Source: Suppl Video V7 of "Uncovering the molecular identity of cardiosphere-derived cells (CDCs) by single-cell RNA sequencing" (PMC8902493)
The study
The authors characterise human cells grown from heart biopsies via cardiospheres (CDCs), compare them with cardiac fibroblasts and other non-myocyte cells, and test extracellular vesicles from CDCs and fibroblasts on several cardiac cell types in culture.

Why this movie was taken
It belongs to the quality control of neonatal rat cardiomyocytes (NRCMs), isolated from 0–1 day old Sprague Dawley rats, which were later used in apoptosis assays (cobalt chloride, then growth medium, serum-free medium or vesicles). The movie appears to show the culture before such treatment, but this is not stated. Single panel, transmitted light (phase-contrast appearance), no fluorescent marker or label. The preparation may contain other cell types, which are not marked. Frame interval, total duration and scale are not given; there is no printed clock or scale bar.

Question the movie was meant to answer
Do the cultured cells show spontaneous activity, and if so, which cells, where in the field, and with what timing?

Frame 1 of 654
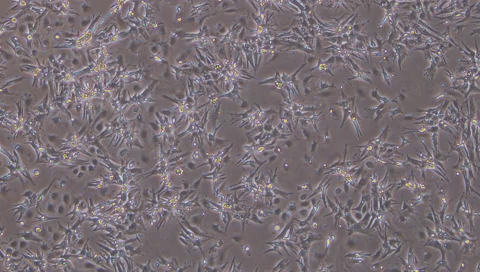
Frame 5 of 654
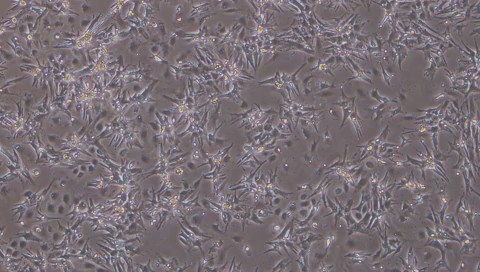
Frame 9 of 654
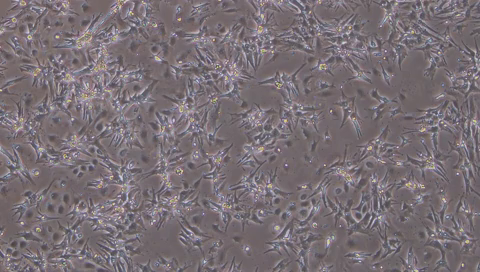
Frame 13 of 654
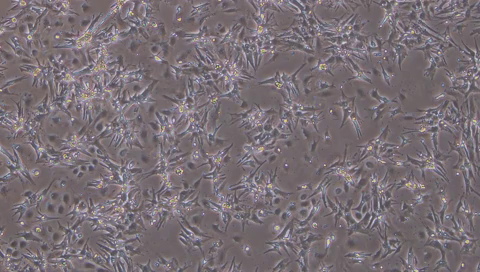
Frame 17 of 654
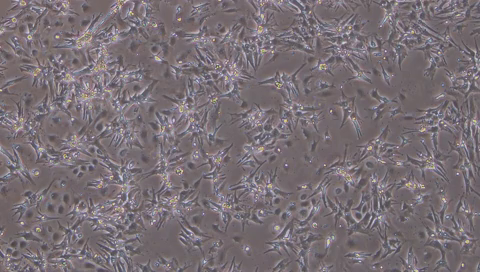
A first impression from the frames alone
A patch inside the beating network follows it intermittently and always late, like tissue beyond a partial conduction block. Seen, using the beat times in notes 5-15: the patch contracts near 24, 94, 137, 163, 221 and 272 before the pause, about 3-7 frames after network beats, while the network beats 17 times. After the restart it follows each network beat from 383 to 557, then only one of the last seven. These lists give 6 of 17, 8 of 8 and 1 of 7. The summary's 5 of 17 and nine consecutive is a slip of one beat; the total of 15 is unchanged. The patch produces no beat of its own through about 110 frames of pause. Established: weak junctions and source-load mismatch cause delay and dropped beats. Inference: the patch is driven through a few bridging cells. An excitable patch that fires but does not shorten visibly is the main alternative.

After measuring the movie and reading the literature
Heart-cell patch skips most beats of surrounding network
In one movie of newborn-rat heart cells, a small patch bordered by cell-poor gaps contracted with only 15 of 32 beats of the network around it: 6 of 17 before a long pause, all 8 just after it, and 1 of the last 7.

What cannot be tested comes first. The film has no voltage or calcium signal, no pacing and no replicate, so the cause of the skipped beats is inferred from motion in one patch.

The culture is a sparse day-2 layer of neonatal rat heart cells, filmed to show that it beats. Most of the measurable field contracts together. A group of linked star-shaped clusters in the middle, bordered over much of its edge by cell-poor gaps, does not.

I projected each sampled frame on the image change of a clear beat. The network beats 32 times around a pause of about 110 frames; the patch beats 15 times: 6 of 17 before the pause, 8 of 8 after restart, 1 of the last 7, exactly the first reader's counts. A neighbouring star gives the same 15 onsets. At 17 of 17 skipped beats the patch does not move. Twenty other tiles follow 26-32 of 32 beats with about zero lag, so compression is not hiding beats.

'Always late' is too strong. Eleven of 15 patch beats come 4-8 frames late; four, including all three after long rests, show no resolved lag at 2-4 frame precision. Five neighbouring clusters give the same picture.

The patch is coupled to the network: 15 of 15 beats fall 0-8 frames after a network beat, 3 of 3 slow beats coincide, and none occurs in the pause. Within fast beating alone the locking is moderate: p=0.011, p=0.051 by circular test, and under 2-frame timing errors only 58% of runs stay below 0.05. A weakly coupled oscillator therefore remains possible, as does excitation without shortening. Intermittent drive across a few weak bridges is the best account, at about 65%.

Neither rate nor refractoriness alone fits. Followed and skipped beats before the pause have overlapping intervals, and the patch follows 1:1 after the restart with only 12-14 frames since its last beat. At a matched mean interval it follows 5 of 16 before and 5 of 5 after the pause (p=0.012, chosen after seeing the data). Recovery by rest is a possibility from one pause; the late loss may simply be faster beating.

The paper uses the movie only as proof of beating, and Fig. S12 has no beat trace. Nearest in print is PMC3123623, where fibroblast-bridged cardiomyocytes are delayed and lose and regain synchrony; PMC4452796 reports bursts and pauses. This is a clean, unreported case of a known kind. Its practical point is that a well passing as 'beating' can contain an area that misses about half the beats.

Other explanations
1. Weakly coupled oscillator nudged by the network (modulated parasystole). About 18%. For: fast-epoch locking is only moderate; 605 lies 8 frames after one network beat and 4 before the next. Against: 0 patch beats in the pause, although its longest earlier interval was 70 frames; overdrive suppression could excuse this.
2. Excitation at every beat with mechanical failure. About 12%. Not excluded without calcium or voltage. Against: 17/17 skipped beats show rises of 0.00-0.02 rather than graded shortening.
3. Independent uncoupled pacemaker. About 3%. Against: 3/3 coincidence at 383, 443, 479 (p=0.007), and silence in the pause.
4. Passive tugging by neighbours. Under 1%. Against: no patch motion at 17 network beats.
5. Compression or sampling artefact. About 1% for the skipping. Against: patch and star agree 15/15; 20 other tiles follow 26-32 of 32 beats. Individual lags of 4 frames are, however, near codec resolution.

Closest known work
PMC3123623 (opened) is nearest: cardiomyocytes joined through one or two fibroblasts synchronise with added delay (0.67-11 ms v under 0.1 ms direct) and lose and regain synchrony. Same: delayed, intermittent coupling of beating units. Differs: designed single-cell chains, two self-beating cells. Left as new: an unplanned multi-cell patch in a routine culture, with all-or-none skipping (17/32) and 8/8 following after one pause.
PMC4452796 (opened): neonatal rat monolayers with pauses over 3 s and bursts of faster beats, several activation sites, a source/sink account. Differs: no skipping patch in the passages read.
PMC21500 (Bub 1998, bursting calcium rotors): could not be opened; a lead only.
PMC5874259 and PMC6438583: seen in search only, not opened; general block and conduction mechanisms.

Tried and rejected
Deviation from the segment median was dominated by slow codec/drift trends. A running-median baseline inverted fast beats after 490; replaced by raw template traces. Simple rate dependence before the pause: not supported. Time since last patch beat as sole rule: fails at 491-557. Wenckebach lengthening: not resolvable. Restart origin: at 435-441 motion begins in the left half and the patch follows by 443, but at 383 both start within one sampled step, so direction there is unknown. Beat rate in seconds: frame interval unknown. Other low-ratio spots, e.g. lower right edge, were not verified, so this may not be the only such patch.

